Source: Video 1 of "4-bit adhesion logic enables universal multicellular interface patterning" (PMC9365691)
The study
The authors use E. coli MG1655 displaying synthetic surface adhesins, either a nanobody (Nb) or its matching antigen (Ag). Nb2 binds Ag2; Ag2 does not bind Ag2. Strains are seeded as small drops on soft agar (about 0.225%), where the cells grow, divide and swarm outwards.

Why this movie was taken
It compares two pairs of colonies seeded a few millimetres apart. Top panel, "Adhesion": one Nb2 colony and one Ag2 colony (which side is which is not stated). Bottom panel, "No Adhesion": two Ag2 colonies. The round spots are the seeded colonies. The images are macroscopic greyscale views; no fluorescent marker is indicated. According to the methods, macroscopic time-lapses used a Raspberry Pi camera and LED ring light in a small humidified chamber, one frame every 5 min. The printed clock runs from 00:00 to 08:15 (h:m); whether zero is the moment of seeding is not stated. Scale bars 5 mm.

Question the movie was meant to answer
How do the colonies and the agar around and between them change over time, and does this differ between the two pairs?

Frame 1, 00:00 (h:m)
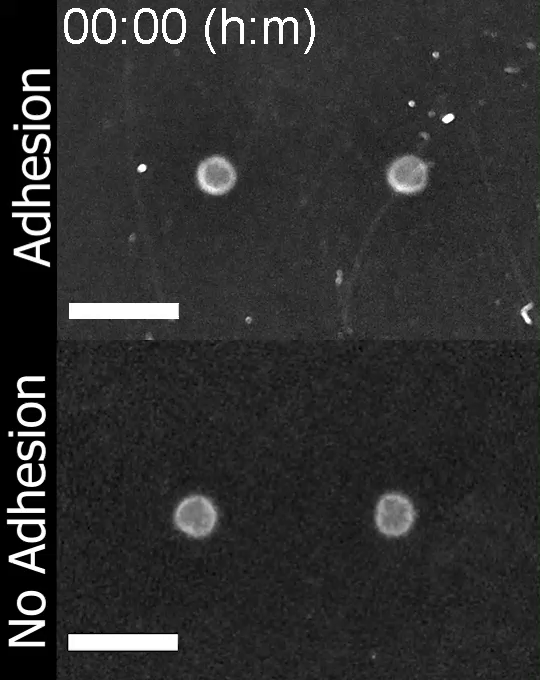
Each spot is a dense founding population of E. coli MG1655, about 1.8 mm across and nearly 9 mm from its partner. The cells carry outer-membrane adhesins, a nanobody or its antigen, and drive themselves with rotating flagella. In such soft agar, dividing cells are known to consume nutrients and follow the attractant gradients they create, so the population normally spreads as an expanding ring. Two facing fronts should eventually meet. Nb2 and Ag2 cells can then bind across strains and probably crosslink into aggregates that swim poorly, whereas two Ag2 populations have no partner to bind and should stay as free single cells. The experiment therefore asks whether adhesion changes what happens where the populations meet.

For now, neither pair has visibly expanded. All four populations are compact and separate, with brighter rims that probably reflect cells deposited at the drop edge, since contrast here comes from light scattered by dense cells. The agar between the partners shows no band or front in either pair, although sparse swimmers would scatter too little light to be detected. The specks and faint curved line in the Nb2–Ag2 agar are there from the start, so they cannot be taken as products of adhesion.

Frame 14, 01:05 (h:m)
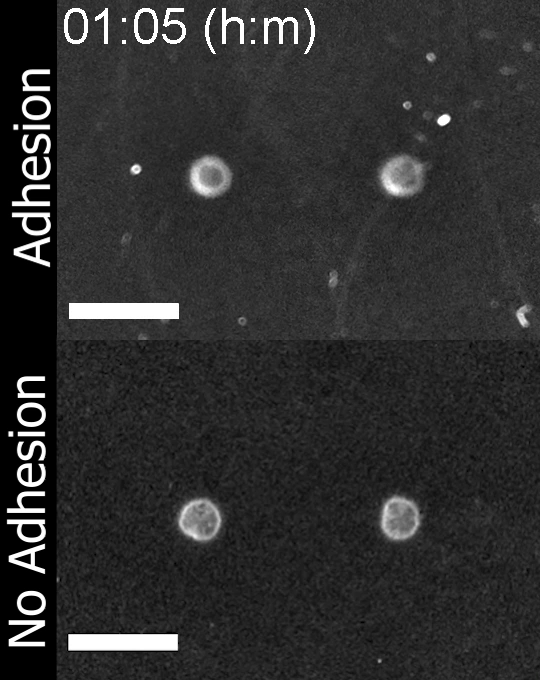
Neither pair has launched a visible migrating front, so over this first hour the populations are probably still adapting and dividing within their founding spots. After dilution, E. coli typically needs time to resume growth, and cells must then consume enough nutrient and attractant to build the gradient that draws a dense band outward. The spots stay near 1.8–1.9 mm across, and no band or ring appears in the agar around or between them.

The Nb2–Ag2 spots gained somewhat broader, brighter rims, but mostly within the first ten minutes. That is too fast for growth to explain easily; the drop settling into the agar, or a small focus change, is more likely. The Ag2–Ag2 spots show crisper rims and slightly mottled interiors without spreading. Nothing here yet distinguishes adhesion from no adhesion: the partner populations remain millimetres apart, with no sign that their cells have met, although a few early swimmers would go undetected.

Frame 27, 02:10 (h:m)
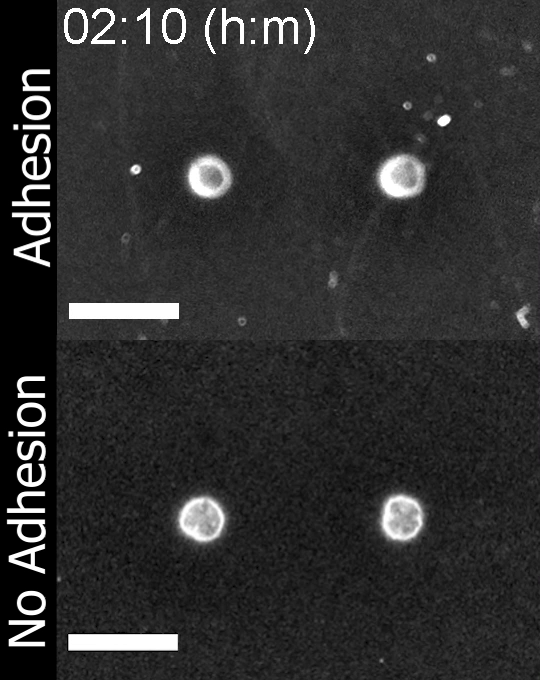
All four populations are now growing: cells divide within the founding spots faster than they leave. Each spot scatters steadily more light through the hour, most clearly after about 01:40, while the surrounding agar stays equally dark, so rising cell density explains this better than a lighting change. The gain is greatest at the rims, where cells were probably deposited most densely and where fresh nutrients and oxygen diffuse in from uncolonised agar.

The spots widen only slightly, to about 2.0–2.1 mm, and a faint haze now hugs the Ag2–Ag2 edges. That haze could be the first cells swimming into the gel pores, or just glare from brighter rims. No dense band has separated from any spot, so chemotactic migration has not visibly begun.

Both pairs behave alike, as expected while each colony contains a single strain: without its partner, neither Nb2 nor Ag2 has anything to bind, and the agar between the partners is still empty of visible cells.

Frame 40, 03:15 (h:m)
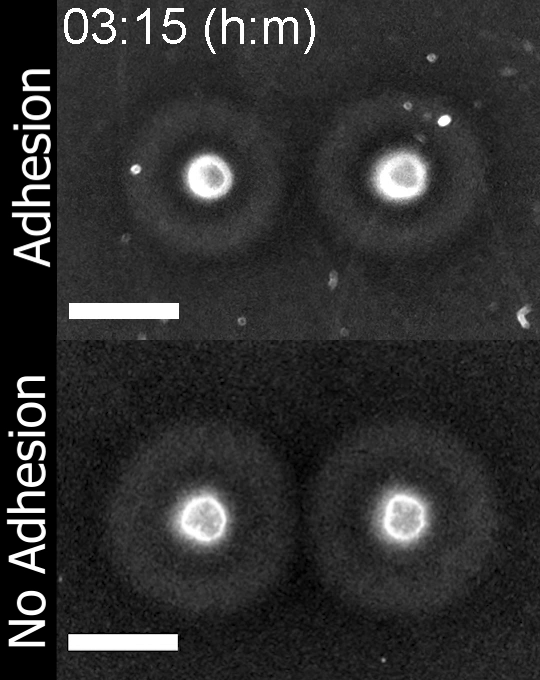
All four populations have now launched expanding waves of swimming cells. From about 02:30–02:40, haze spreads outward from the spots, supporting the view that the earlier Ag2–Ag2 haze was the first cells entering the gel. By 03:05–03:15 each halo is denser toward its edge, with a darker zone behind it. This fits cells depleting attractant locally and climbing the gradient together, while most of the founding population has yet to leave and keeps the spots dense. Diffusive spreading alone should leave density falling steadily outward, not a ring.

The fronts advance roughly 2.5–3.5 mm/h. The Ag2–Ag2 rings lead, at about 8.7 mm across, against 7–8 mm for the Nb2–Ag2 rings. This head start precedes visible contact, so cross-strain adhesion is an unlikely cause; inoculum, plate or strain differences could explain it.

A dark gap still separates each pair, about 1 mm for Nb2–Ag2 and half that for Ag2–Ag2, with no sign yet of aggregation between them.

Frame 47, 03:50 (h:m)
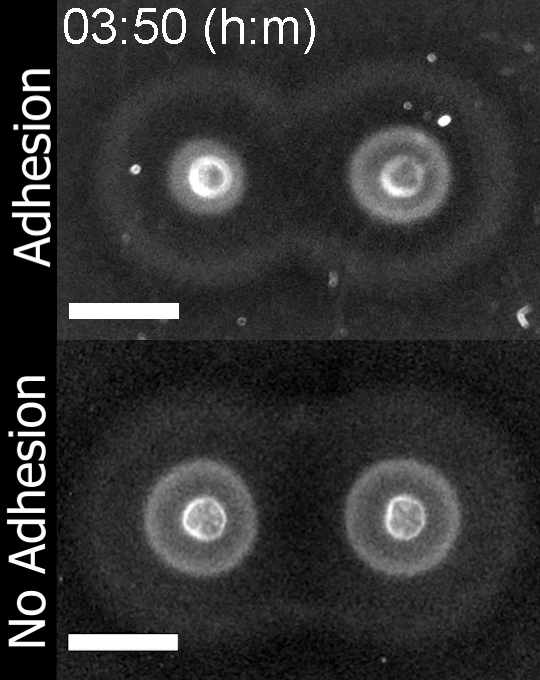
The first waves have met and merged in both pairs, and each founding population has launched a second, denser wave. The Ag2–Ag2 fronts touch at about 03:20–03:25 and the Nb2–Ag2 fronts at about 03:30. In both pairs the facing arcs then fade, while the outer arcs advance as one joined contour. Each front probably ran into agar whose attractant the other had consumed, so its guiding gradient collapsed and its cells dispersed. No dense line marks the Nb2–Ag2 contact; these sparse waves may bring too few cells together for any binding to show.

Three founding spots dim clearly as the new rings leave, so the second wave draws its cells from the dense founding population; the fourth, in the Nb2–Ag2 pair, starts later and has dimmed little. E. coli is known to form several successive travelling bands in complex media, as expected when several consumable attractants are present (PMC5988668), which could apply here. The Ag2–Ag2 rings reach about 5.4 mm across, against 3.5 and 4.5 mm in the Nb2–Ag2 pair. These denser fronts remain about 3.6 mm apart in the Ag2–Ag2 pair and nearly 5 mm apart in the Nb2–Ag2 pair, so their meeting should test adhesion better.

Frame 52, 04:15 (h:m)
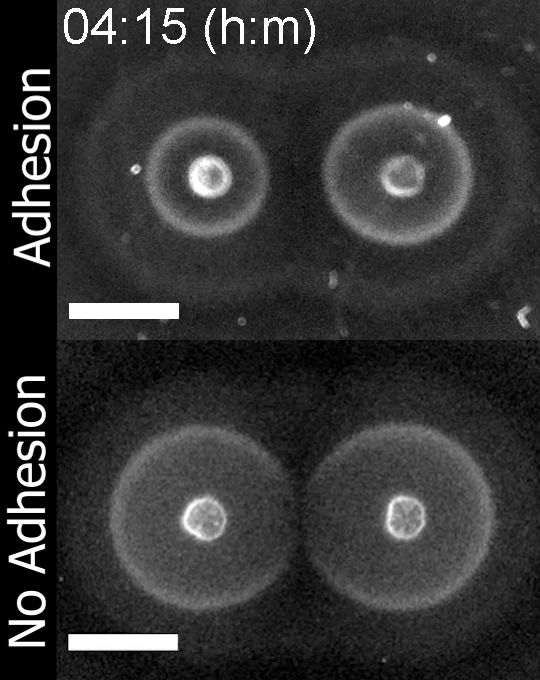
The second, denser waves are running outward in both pairs, and in the Ag2–Ag2 pair they are on the point of meeting. As cells at each front consume attractant, they steepen the gradient they follow, so the band travels with them. The Ag2–Ag2 rings reach about 8.5 mm at nearly 4 mm/h, leaving a dark gap of less than 0.5 mm. Their facing arcs dim before touching while their outer arcs stay dense, probably because both populations are now draining the same strip of agar, weakening the gradient there.

The Nb2–Ag2 rings advance more slowly, about 2.5 mm/h, reaching roughly 5.6 and 6.7 mm and remaining about 2.5 mm apart. Both rings are slow all round, although one should be the same Ag2 type, so plate conditions seem likelier than adhesion; effects of earlier first-wave mixing cannot be excluded. From about 04:05 the gap between them may hold a barely detectable midline, absent from the Ag2–Ag2 gap. If real, it would be the first few first-wave swimmers binding across strains, but at this strength it could also be uneven background.

The joined first waves keep spreading and fading, with the waist between them filling out in the Nb2–Ag2 pair.

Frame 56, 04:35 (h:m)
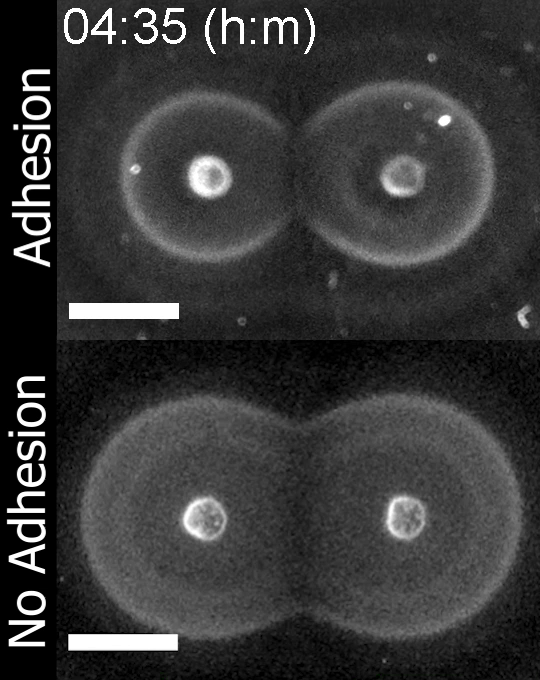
The second waves have now met in both pairs, and so far both meetings look mainly like two populations draining the same strip of attractant. The Ag2–Ag2 fronts touch at about 04:15–04:20 and the Nb2–Ag2 fronts at about 04:30. In each pair the facing arcs fade before contact and leave a darker seam, while the outer arcs stay distinct. Because Ag2 cells cannot bind each other, this fading needs no adhesion. In the Nb2–Ag2 seam a midline is at most a trace, close to the noise; contact is only minutes old, and crosslinking would probably take longer to build visible aggregates.

The joined Ag2–Ag2 front is already filling in its waist as it advances at about 4 mm/h. The Nb2–Ag2 fronts have sped up to roughly 3–3.5 mm/h, which weakens the idea that earlier mixing had slowed them.

Behind these fronts, a fainter band is emerging around one Nb2–Ag2 spot and more diffusely in the Ag2–Ag2 pair, probably a third wave following another attractant.

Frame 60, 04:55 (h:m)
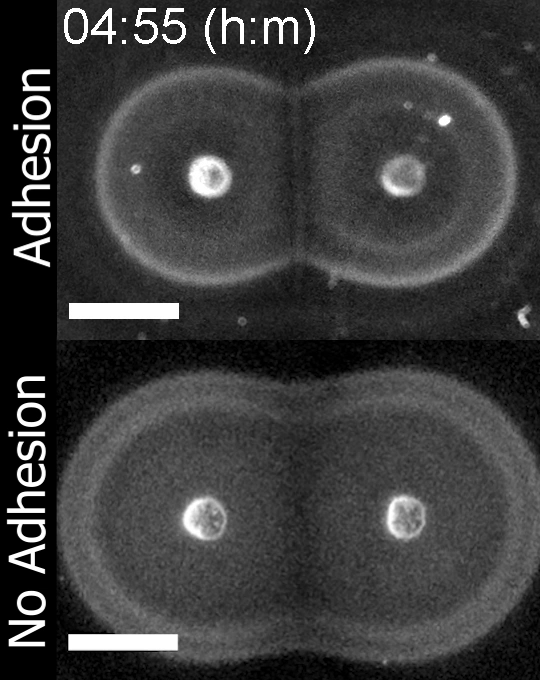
The Nb2 and Ag2 populations may now be starting to build an adhesive boundary where they meet. From about 04:40, within some ten minutes of contact, their single dark seam resolves into a thin, denser line flanked by two narrow depleted strips, and by 04:55 it runs along most of the contact. Cells that collide and bind would probably lose motility and pile up there, while neighbouring strips lose swimmers to the aggregate. The Ag2–Ag2 seam stays one broad, diffuse dim zone without a midline, as expected if attractant depletion alone shapes it. The line is faint, but it strengthens steadily across these frames and stands clear of the background averaged along its length; whether it lasts is still to be seen.

Away from the seam, migration continues. Second-wave fronts now advance about 3–3.5 mm/h in both pairs, so the Ag2–Ag2 lead in speed has gone and their waists are filling. The third wave has become a distinct ring around one Nb2–Ag2 spot and, in the Ag2–Ag2 pair, a denser shell with a sharp inner edge trailing the joined front.

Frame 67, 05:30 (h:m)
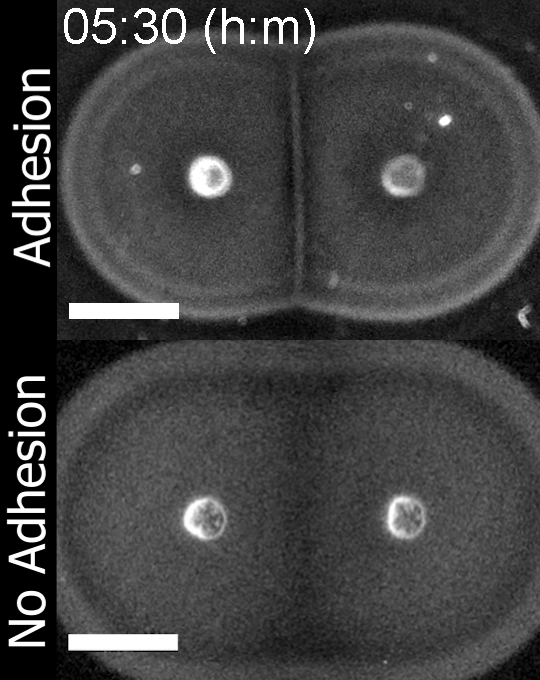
The Nb2 and Ag2 populations are now building a stationary, dense boundary where they meet, so last note's tentative line has passed its test. It strengthens steadily, stays put, and lengthens from about 7.5 to 11 mm as the advancing fronts bring fresh cells together at the waists. Nb2–Ag2 binding probably crosslinks colliding swimmers into aggregates too large to move through the gel pores, and more arriving cells stick to them. The dark strips on either side fit this capture, although attractant depletion also thins cells there. Growth of trapped cells may add to the line.

The Ag2–Ag2 seam remains broad and dim with no midline, despite its earlier contact, so meeting alone does not make a ridge.

Adhesion has not stopped outward migration: Nb2–Ag2 fronts advance nearly 3 mm/h and bridge the shallow waists. Third waves now trail the fronts around both Nb2–Ag2 spots, while the Ag2–Ag2 shell blends into its leading band.

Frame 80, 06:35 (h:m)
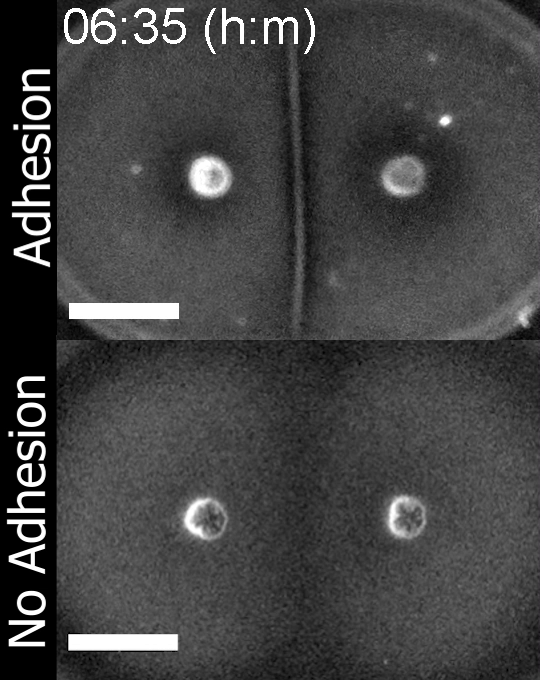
The Nb2–Ag2 boundary has finished lengthening within view and holds its place. Its growing end followed about ten minutes behind the joined front, reaching the edge of view at about 06:15. Fresh Nb2 and Ag2 swimmers probably met and crosslinked there as the waist filled. Older parts kept gaining contrast until about the same time, at a constant width near 0.35 mm, then levelled off. Its steady position suggests that trapped cells stay put, and the dark flanking strips endure, perhaps because both sides keep losing swimmers to the aggregate.

The Ag2–Ag2 seam is still diffuse, about 2 mm wide, without a midline, about two hours after contact. That supports specific binding, not collision or depletion alone, as the cause of the ridge. In this pair the leading band outruns the population behind it, opening a dark, sparse belt between them before most of the band leaves view. The founding spots also start to hollow, probably as their cells leave or die.

Nb2–Ag2 fronts still migrate outward, at roughly 2–2.5 mm/h. Widening cleared zones surround both of their founding spots, larger around one, as swimmers probably leave nutrient-poor agar. The strips and these zones look darker than uncolonised agar did at the start, so background handling probably exaggerates the loss of cells.

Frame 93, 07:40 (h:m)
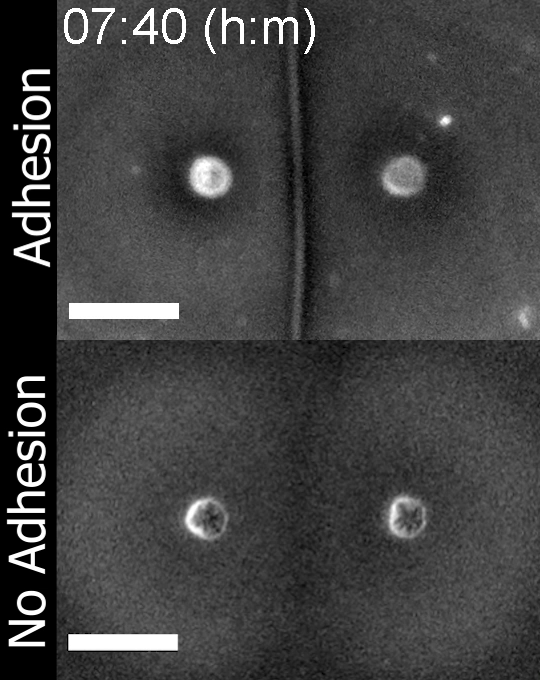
The Nb2–Ag2 boundary is now persisting without an advancing front nearby to feed it. The joined front leaves view between about 07:00 and 07:20, yet the dense line stays in place, about 0.3 mm wide, and now spans essentially the whole visible contact, about 15 mm. Free swimmers would be expected to blur so narrow a line within three hours, so its sharpness suggests that Nb2–Ag2 bonds hold the aggregated cells in the gel. The line does not visibly thicken or gain contrast, so capture and growth have probably slowed as nutrients and motile cells run down.

The dark flanking strips also endure, perhaps because swimmers that drift in are still captured, or because little nutrient remains there for regrowth.

The Ag2–Ag2 seam is still a broad, dim zone with no midline, more than three hours after contact. Both populations behind the departed band look nearly static, as expected if migration has largely passed beyond view. Their founding spots keep dimming and hollowing, leaving a bright rim that is strongest on one side, which suggests that cells there disperse or lyse. The Nb2–Ag2 spots change much less.

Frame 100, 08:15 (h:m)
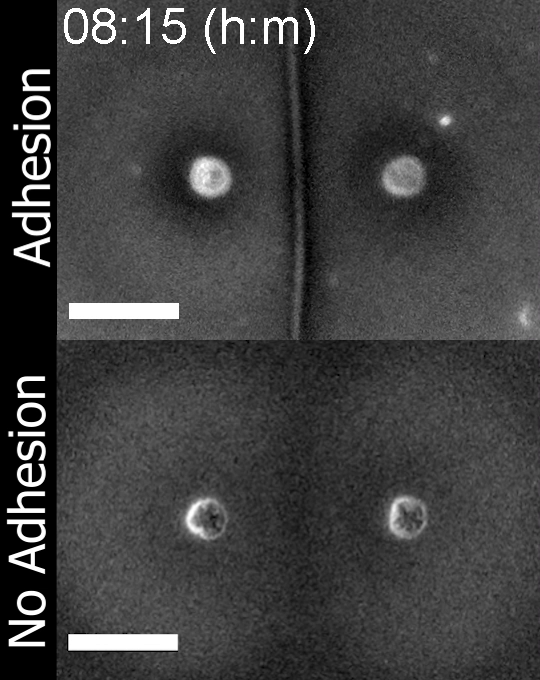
The Nb2–Ag2 populations keep their adhesive boundary but no longer visibly build it. The dense line holds its position, its width of about 0.3 mm and its flanking depleted strips, and its contrast with them stays nearly constant along its length. The line and its surroundings dim together, in a view that is dimming overall, so the boundary is not visibly dissolving. Held cells probably stay crosslinked in the gel while few new swimmers arrive and growth slows.

Cleared zones around both Nb2–Ag2 founding spots persist, perhaps deepening slightly. The Ag2–Ag2 populations become a little more diffuse, as expected if unbound swimmers keep dispersing, and their seam stays broad and dim with no midline almost four hours after contact.

Overall, both pairs deplete the agar and migrate outward in successive waves, but only the pair with matching adhesins leaves a sharp, lasting line where its populations meet. Binding is therefore the likely cause, although this view cannot resolve the aggregates themselves, and the movie shows one example of each pair.

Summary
E. coli cells grow in the founding spots, consume attractants and follow the resulting gradients outward. When Nb2 and Ag2 populations collide, matching adhesins probably crosslink swimmers into aggregates trapped in the gel.

For about two hours all four populations stayed compact, brightening most clearly after 01:40. Sparse first waves left from about 02:30 and merged at 03:20–03:30, leaving no clear ridge in either pair. Denser second waves followed, travelling at roughly 2.5–4 mm/h. They met at about 04:15–04:20 in the Ag2–Ag2 pair and 04:30 in the Nb2–Ag2 pair, with facing arcs fading as both populations probably drained the same attractant.

From about 04:40 a dense line appeared at the Nb2–Ag2 contact. It strengthened until about 06:15 and lengthened behind the joined front, reaching about 11 mm by 05:30 and the edge of view, about 15 mm in all, by 06:15–06:35. It then persisted to 08:15 with nearly constant width and contrast. The Ag2–Ag2 seam stayed about 2 mm wide and dim. Outward migration continued in both pairs.

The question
Both pairs grow, send out successive waves and merge (03:15, 04:35), but only the Nb2–Ag2 pair builds a narrow, stationary, dense boundary flanked by depleted strips (05:30, 08:15). The Ag2–Ag2 pair keeps a diffuse seam without a midline. The movie clearly answers how the patterns differ, and shows that collision and depletion alone did not make a line in the control.

By itself it only partly answers why: aggregates are not resolved, each pair appears once, and the plates also differed in wave timing and sharpness. The study's fluorescence movie supports cross-strain binding: clusters mixing both strains grow over 2.5 h at an Nb2–Ag2 interface but not at a null–Ag2 one. The study's simulation without adhesion fills its seam soon after contact, so the lasting dim Ag2–Ag2 seam probably needs something more, such as local nutrient depletion. Whether cells cross the boundary cannot be judged here without strain labels.

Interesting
First, the sparse first waves merged without a clear ridge, whereas the second built one within about 10 minutes of contact. Visible patterning may require enough encounters; slow adhesin expression is an alternative. A barely detectable midline at 04:05–04:20, before the second waves touched, hints that first-wave cells had already begun to bind. Fairly sure of the timing, unsure of the early trace and the cause. Vary inoculum and induction time, and image contact microscopically.

Second, the boundary lies about 0.3 mm toward the later-starting Nb2–Ag2 colony, and its ends bend slightly toward that side, more at one end (08:15). The study's simulation of unequal starts likewise curves the boundary around the later colony, so the line probably records where unequal fronts met. Fairly sure of the offset, less of the curvature. Stagger seeding times and compare predicted with observed lines.

Third, late on the Nb2–Ag2 founding spots stay dense inside cleared zones, while the Ag2–Ag2 spots hollow out with little clearing around them (08:15). Cells may have left depleted agar around the first pair and the spots themselves in the second; plate differences could explain both. Since these changes lie away from the boundary, a role for adhesion is doubtful. Compare replicate single Nb2 and Ag2 colonies, measuring local cell density and nutrients.

